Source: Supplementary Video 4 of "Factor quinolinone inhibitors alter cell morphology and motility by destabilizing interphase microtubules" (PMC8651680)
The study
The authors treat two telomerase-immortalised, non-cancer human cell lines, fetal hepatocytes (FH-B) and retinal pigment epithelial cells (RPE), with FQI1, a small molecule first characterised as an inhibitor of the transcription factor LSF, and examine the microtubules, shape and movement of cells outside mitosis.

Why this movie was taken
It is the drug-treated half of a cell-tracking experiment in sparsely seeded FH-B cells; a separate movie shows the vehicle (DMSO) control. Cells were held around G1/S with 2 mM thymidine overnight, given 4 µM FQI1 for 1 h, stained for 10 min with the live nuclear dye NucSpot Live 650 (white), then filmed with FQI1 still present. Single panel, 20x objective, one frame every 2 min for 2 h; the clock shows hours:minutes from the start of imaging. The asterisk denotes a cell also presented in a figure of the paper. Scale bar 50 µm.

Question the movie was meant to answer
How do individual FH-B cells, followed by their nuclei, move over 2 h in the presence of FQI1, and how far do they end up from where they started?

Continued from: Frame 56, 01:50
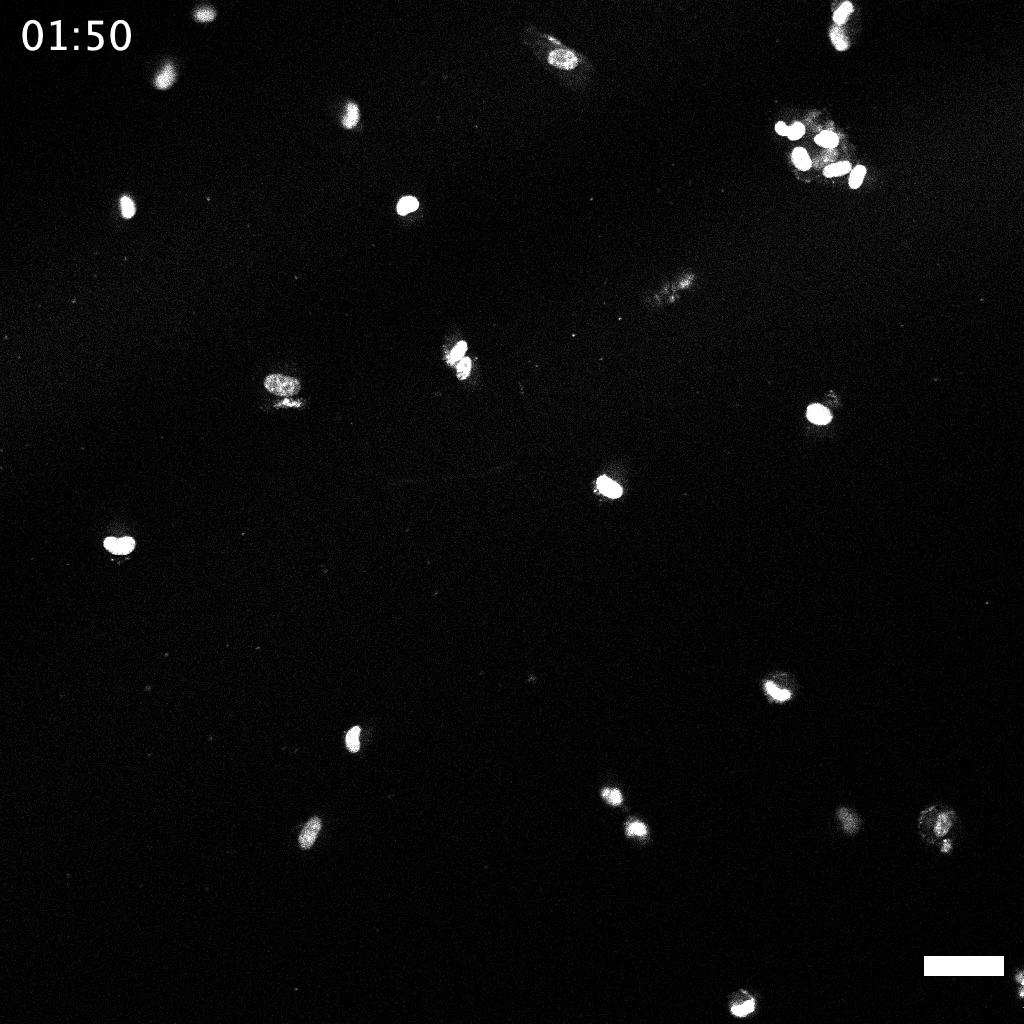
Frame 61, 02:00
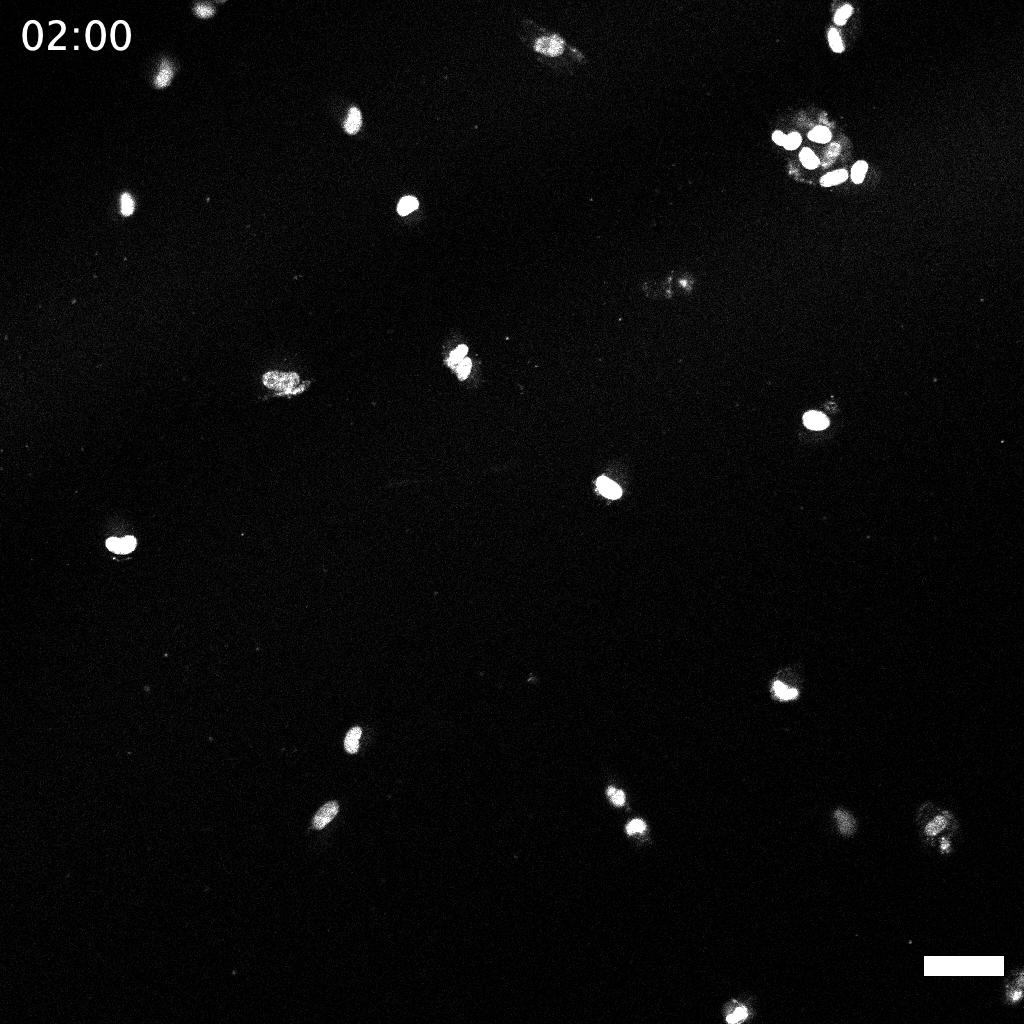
The recording closes with the cells still able to move, but some paths keep doubling back. In the lower left, the travelling nucleus continues its return for about 15 µm toward its nearly stationary neighbour, cutting their gap from roughly 65 to 50 µm. The upper-left pair has largely stopped separating, at about 47 µm.

In the elongated upper cell, the nucleus slides about 12 µm along the cell's long axis, mostly after 01:54. Extranuclear dye that lay ahead of it now trails behind, so the nucleus probably moved within the cell, pulled by motors or squeezed by actomyosin. Such sliding would count as migration in a nuclear track. In the left-hand cell, the separate dye band comes back against the nucleus.

The upper-right cluster's nuclei shuffle by about 5–6 µm. The bean-shaped nucleus below the field's centre holds still, and the collapsed central nucleus ends as a small bright body with granular dye, neither divided nor re-expanded. Under FQI1, then, these cells combine local wandering with occasional longer runs; calling that impaired requires the DMSO tracks.

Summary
Isolated fetal hepatocytes crawl by coupling actin protrusion and contraction to substrate grip, while actomyosin and microtubule motors carry the nucleus. NucSpot shows mainly the nucleus, so every motion here combines cell travel with nuclear movement inside the cell.

From 00:00 to 02:00 in FQI1, most nuclei jostled locally and changed shape, bending, notching or rotating. A minority travelled. One upper pair of nuclei parted from about 14 to 64 µm. In the upper left, two nuclei approached, touched, swung around each other and parted. The lower-left travelling nucleus approached its neighbour until about 01:02, moved away until 01:34, then returned. The right-hand nucleus and the left-hand cell with grainy dye kept a course throughout.

I saw no clear division. The central nucleus folded at 00:10, narrowed to a band by 00:12 and became a compact body by 00:24, about a quarter of its starting area with little change in total dye. It never split or re-expanded, and from 00:34 it tumbled beside granular dye. A dying, loosely attached cell is the likeliest reading; a tilted nucleus in a detached cell is the alternative. The upper-right cluster resolved from bright bars into several intact ovals. Rising brightness elsewhere probably reflects continued dye uptake.

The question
Partly. Debris drifts about 7 µm between 00:00 and 02:00, mostly early. After subtracting that, many nuclei, including the asterisked one (about 5–6 µm), end roughly 10 µm or less from their origins. The bean-shaped nucleus below the field's centre has hardly moved. Others end about 15–28 µm away, including both members of the separated upper pair. The right-hand nucleus and the grainy-dye cell end about 35 µm away after steady progress, and the two upper-left nuclei end farthest, about 45–50 µm. Nuclei that touch or leave the field cannot all be traced. Net distance can hide movement: the lower-right nucleus ends within about 5 µm of its start after repeated swings of up to 21 µm.

This movie alone cannot show that FQI1 reduced movement. In the companion DMSO field, tracked the same way, median net displacement was about 27 µm (18 nuclei) against about 12 µm here (22 nuclei), and the asterisked control cell ended about 97 µm away. That fits reduced net travel, but it is one field each and many control cells lie in strands.

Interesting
1. The grainy-dye cell's signal shortens from about 65 to 36 µm, most abruptly at 00:32–00:40, while its nucleus advances. The companion membrane-labelled FQI1 movie shows many cells pulling in long ends and rounding within about 15 min, so this may be a late case. Confidence is moderate, because dye may not mark the cell edge. Membrane or actin labelling, with FQI1 washout, would test this.

2. The lower-right nucleus swings back and forth about 20 µm every 24–26 min from 00:20, fading after 01:40; one nucleus of the lower pair does so more weakly, about every 24 min. No control track repeats this clearly. Microtubule loss can raise actomyosin contractility through RhoA (PMC2705188), so periodic contraction is a guess. Blocking ROCK or myosin while imaging actin would test it.

3. Several nuclei become notched or crescent-shaped, with faint dye beside the concave side (left-hand and lower-right cells, 01:34–02:00). The indentation could face the centrosome or a bundled microtubule array. The shapes are clear, the cause a guess. Imaging tubulin, pericentrin and lamin together would help.

4. The upper-right cluster holds about six or seven oval nuclei that rearrange within a shared haze (01:02–02:00). It could be a multinucleate cell or crowded cells; I favour multinucleate only modestly. Membrane staining would decide, and imaging before FQI1 would show whether it predates treatment.

